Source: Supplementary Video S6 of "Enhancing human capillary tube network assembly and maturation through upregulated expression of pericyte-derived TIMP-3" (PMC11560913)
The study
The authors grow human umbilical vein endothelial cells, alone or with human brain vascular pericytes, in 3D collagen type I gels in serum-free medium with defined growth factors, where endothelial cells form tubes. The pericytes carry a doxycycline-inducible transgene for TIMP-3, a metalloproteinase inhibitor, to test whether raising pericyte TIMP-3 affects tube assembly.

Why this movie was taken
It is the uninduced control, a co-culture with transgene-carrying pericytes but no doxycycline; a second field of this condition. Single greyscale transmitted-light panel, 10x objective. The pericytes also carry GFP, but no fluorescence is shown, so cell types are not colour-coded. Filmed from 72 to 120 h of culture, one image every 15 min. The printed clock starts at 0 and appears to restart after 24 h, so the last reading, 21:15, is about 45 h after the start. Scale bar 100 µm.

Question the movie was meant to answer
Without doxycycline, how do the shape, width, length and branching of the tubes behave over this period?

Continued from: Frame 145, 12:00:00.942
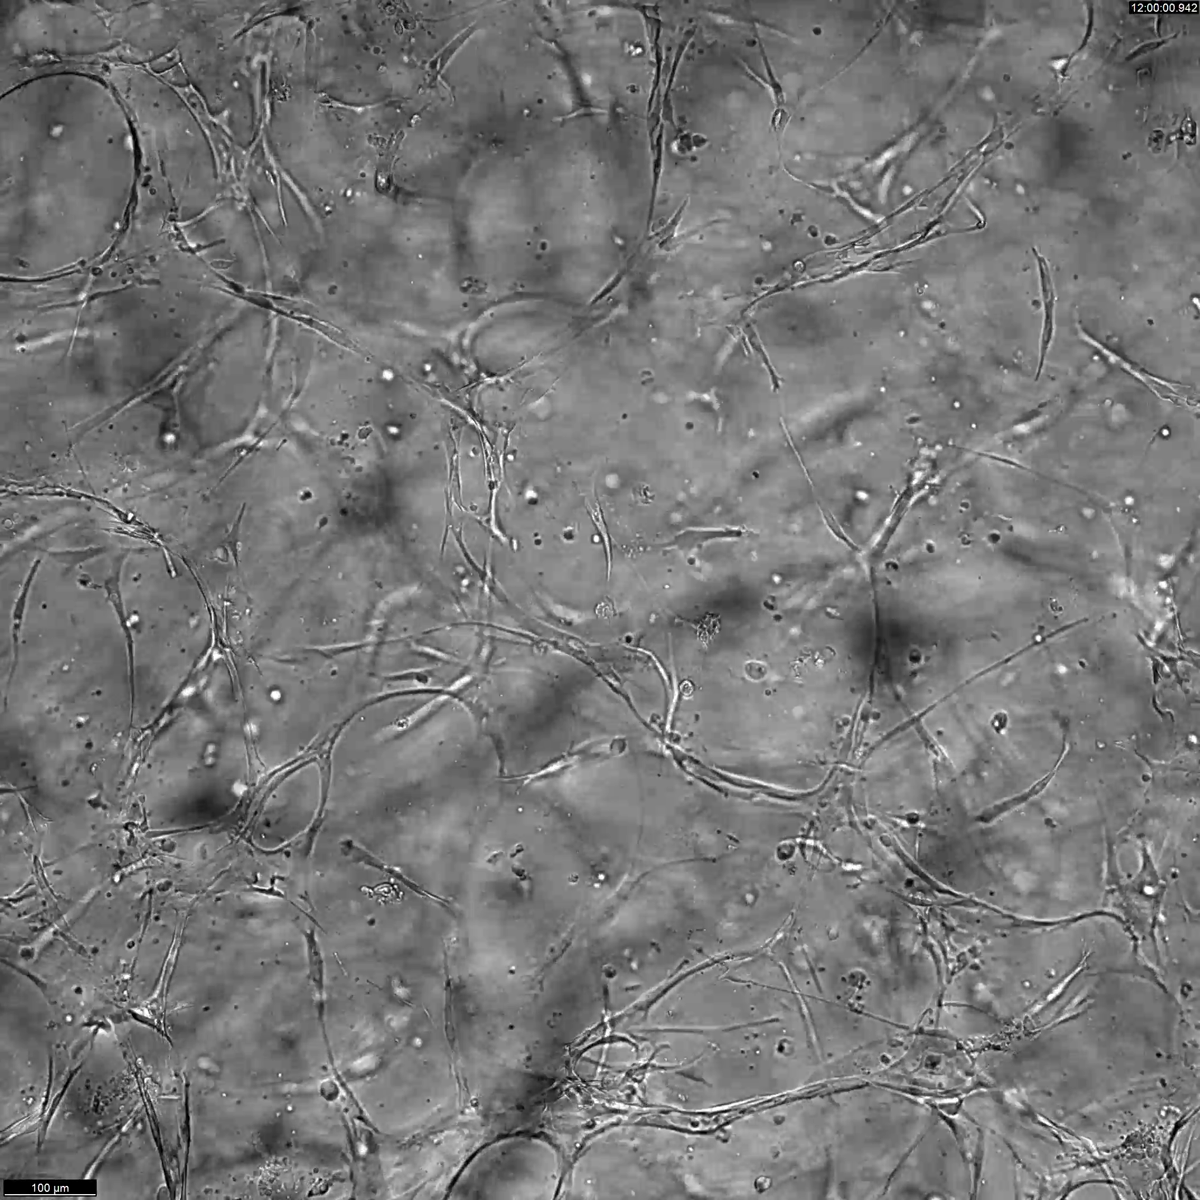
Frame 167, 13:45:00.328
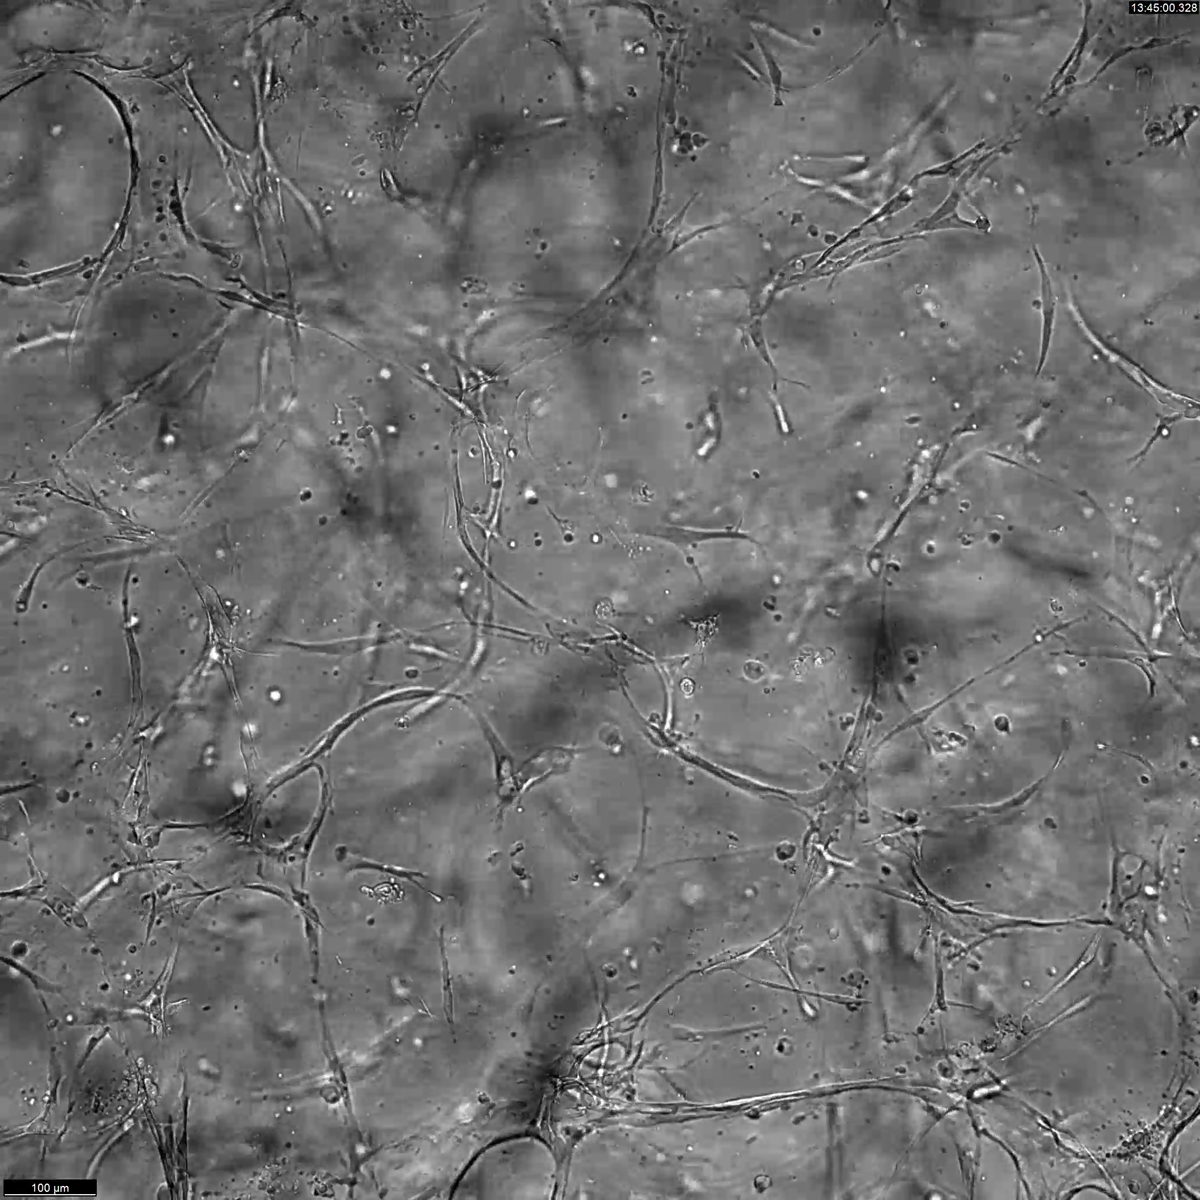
The cells trade one link for another rather than completing the bridge expected at upper right. The branch closes its gap with the process rising from the Y-junction, but the process releases the junction at about the same time. Its freed end then withdraws about 130 µm over roughly 80 minutes, forming a blunt, bulb-like tip. This steady withdrawal fits active actomyosin contraction better than a sudden elastic snap. The Y-junction is left as a blunt-ended cord; its lower limb also fades, partly through defocus.

At the diagonal cord's junction, the cells briefly spread into a web, then the inner limb thins and frays while the hooked limb persists, perhaps because cells shift onto the remaining route.

Nearby contacts strengthen: the V beneath the arch becomes a compact junction with a thicker arch limb, and a cord from the lower network rises to the junction cluster, apparently restoring a lost link. Tubes still show no general widening.

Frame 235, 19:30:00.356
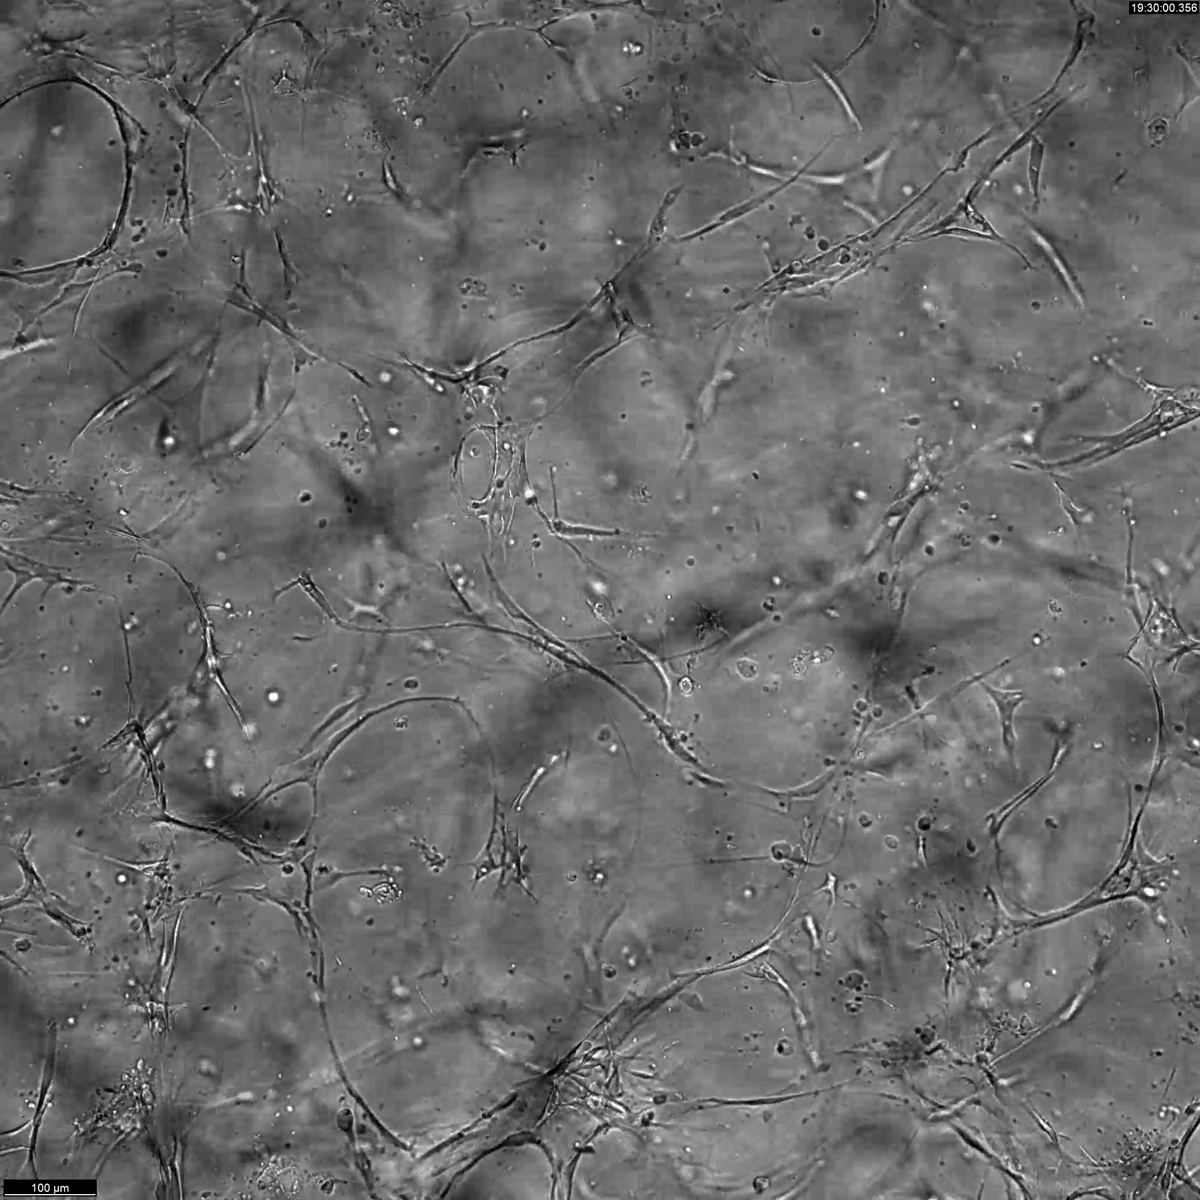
The co-culture is now losing junctions faster than it replaces them, and surviving cords straighten rather than widen. In the close-up, the cord between the junction cluster and the lower-right network breaks within about two hours. Its inner part then collapses into a ragged, spiky remnant that stays put, probably retraction or cell death. The lower-right end regrows differently: the nearby curved cell swings round and appears to join it.

The junction cluster itself thins, leaving only slender links to the lower network. The compact V beneath the arch, which I read as strengthening, comes apart: its arch limb frays into a splayed tip about 100 µm further down, and the spindle cell separates. The strand descending from the central hub also parts from the diagonal cord.

Elsewhere, the bottom hub's loose loops give way to one straight cord, and the long cord from the left bends to meet it. This fits contractile tension pulling strands into the shortest route, although matrix tunnels may guide it too.

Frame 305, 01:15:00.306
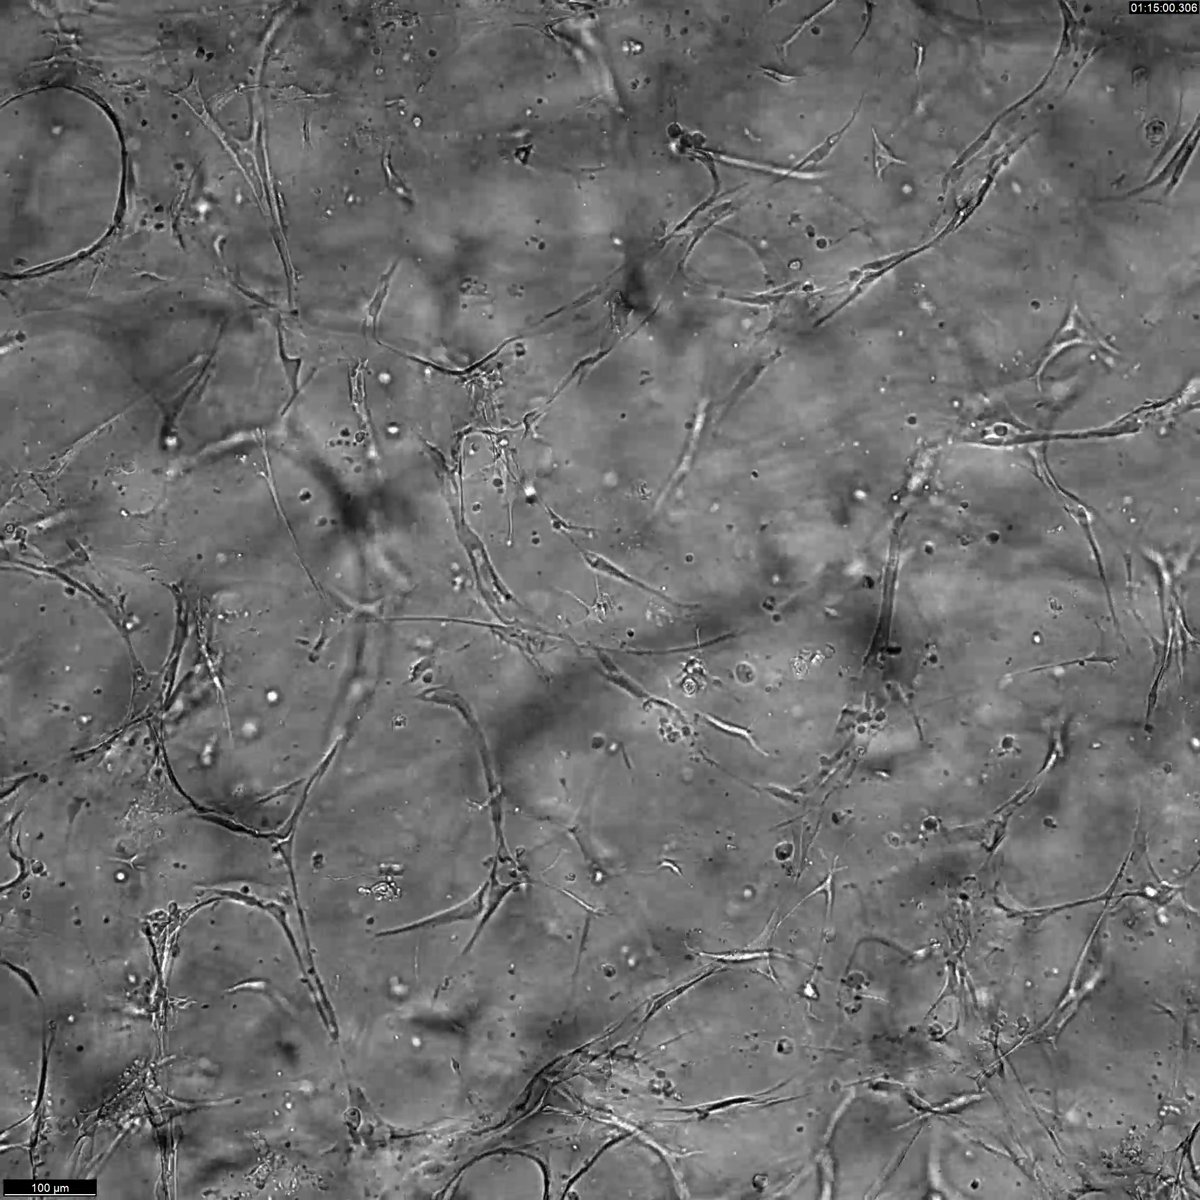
The co-culture keeps remaking its network, with some reconnections offsetting losses, so my "losing junctions faster" reading may have caught a temporary imbalance. In the close-up, the cord slanting toward the diagonal cord loses its lower stretch within the first hour or so. A strand running straight down from the same cluster then becomes a narrow cord with paired borders, suggesting that its cells shift onto another route, although defocus may exaggerate the loss. Nearby, the loose strands at right gather into one line and extend a descending branch.

The central hub regains an apparent link to the diagonal cord through a strand with paired borders, but the hooked limb parts from the junction cluster. Late on, the arch also breaks; its surviving limb ends in a forked base. The long left-hand cord loses its clear connection to the bottom hub.

Actomyosin tension probably straightens strands and strains weak contacts. Tubes remain slender, and paired borders alone do not prove lumens.

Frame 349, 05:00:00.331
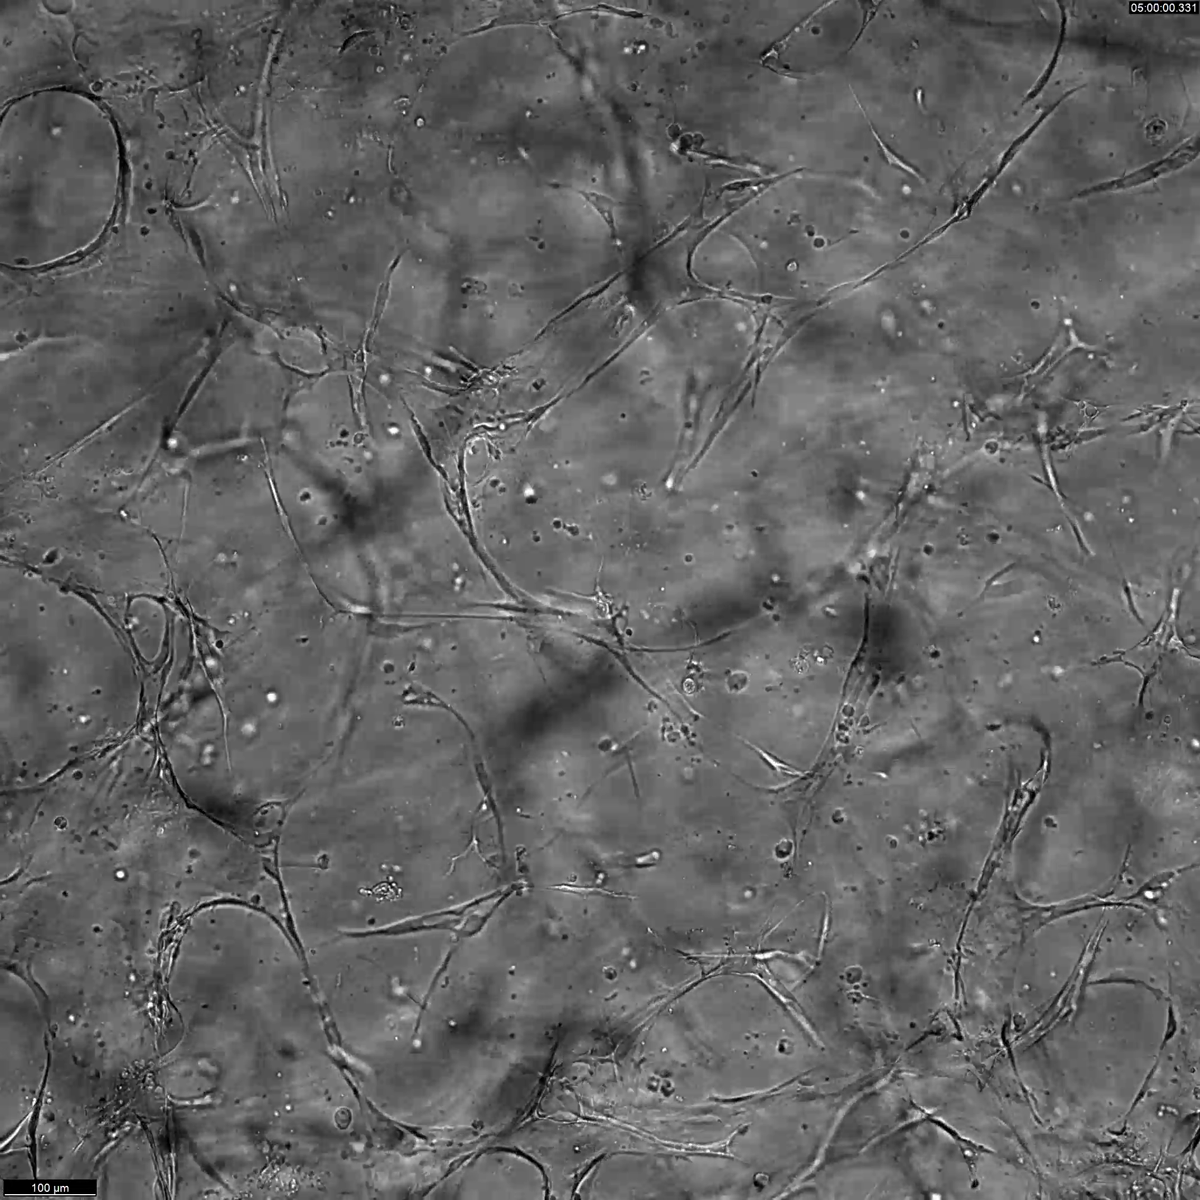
The network is both repairing and losing links, so the new connections change its layout without clearly making it more complete. In the close-up, the paired-border cord at left joins the strand below it, forming one smooth curve within about two hours. The link between the upper clusters thins and bends partway through, then returns as a long straight strand. Nearby, the descending branch separates into two overlapping limbs that later draw together, while its upper end joins the looped junction. The small spindle cell moves toward the diagonal strand, shortens and is no longer separately visible; incorporation, rounding or movement out of focus are all possible.

The long left-hand cord regains a continuous route to the bottom hub, so its earlier loss was temporary. At right, a short branch lengthens into an upright cord reaching the lower network, while the thick cord above it becomes ragged. Migration and contractility probably drive this exchange, perhaps along existing matrix tunnels. Tubes show no consistent widening.

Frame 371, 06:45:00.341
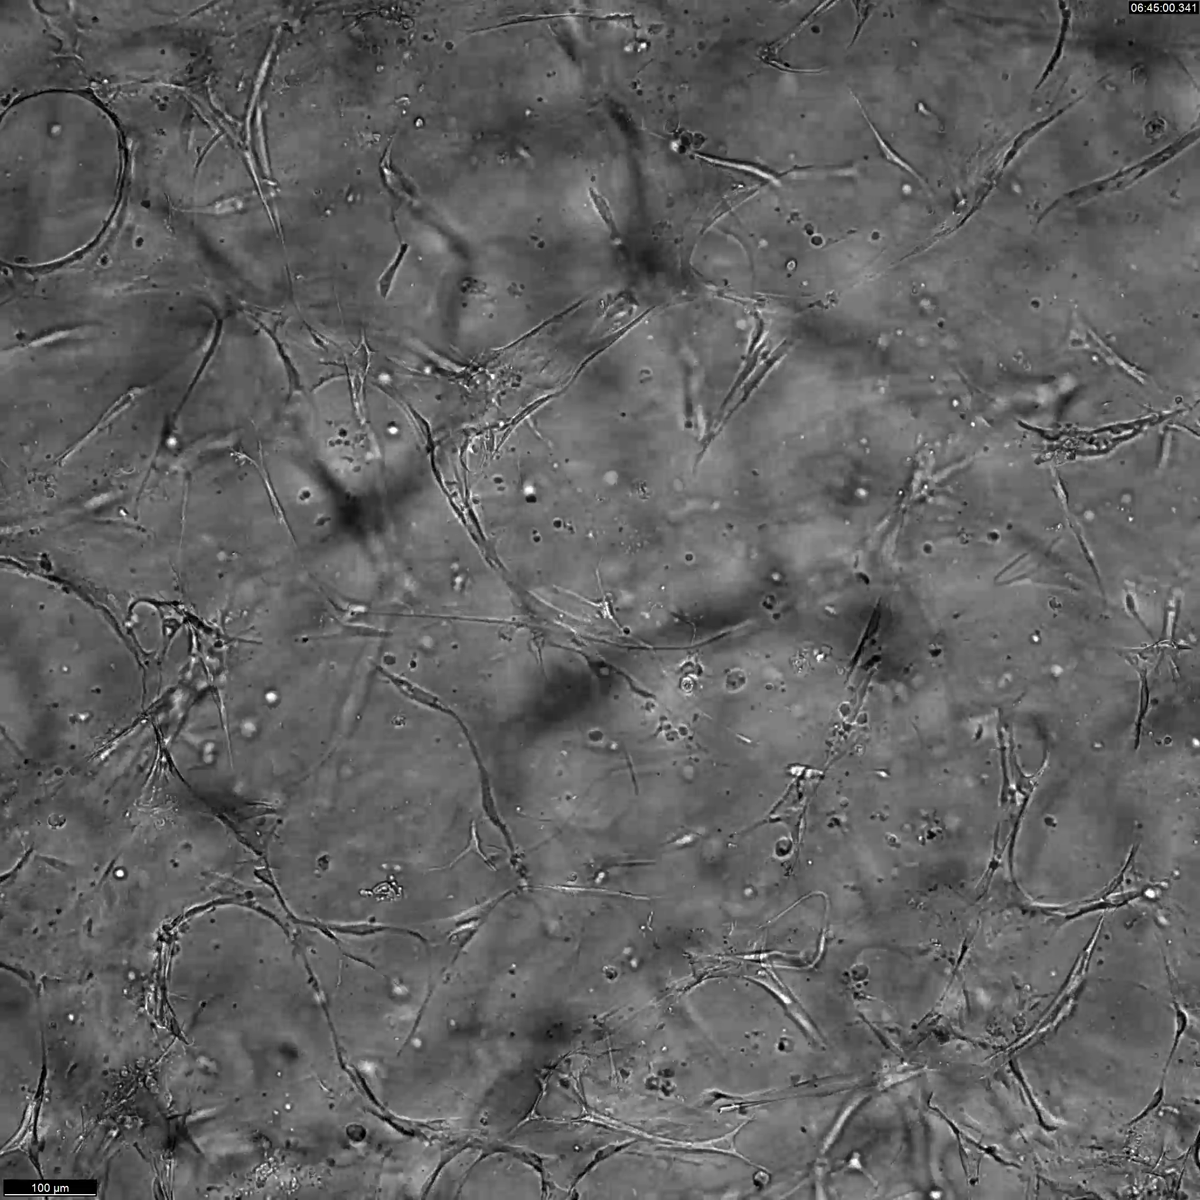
The co-culture keeps exchanging links, and one new bridge is built and lost within this interval. In the close-up, the small branched cell beside the base of the upright cord stretches a thin process toward the diagonal strand, apparently bridging the two after about 45 minutes. Over the next hour the cell body compacts into a bright crosswise shape on the cord, the bridge thins to a short fragment, and the diagonal strand's tip draws back. Contraction on a weak adhesion probably broke it, and no lumen need have formed.

Other cells swap partners. At lower left, a thick limb loses its broad attachment to the small junction while a strand of similar course now joins the neighbouring long cord. At right, the recently lengthened upright cord curves smoothly into the side arch, while its limb to the lower network thins. The thin curved strand at left loses its middle, perhaps partly through defocus. Surviving tubes remain slender.

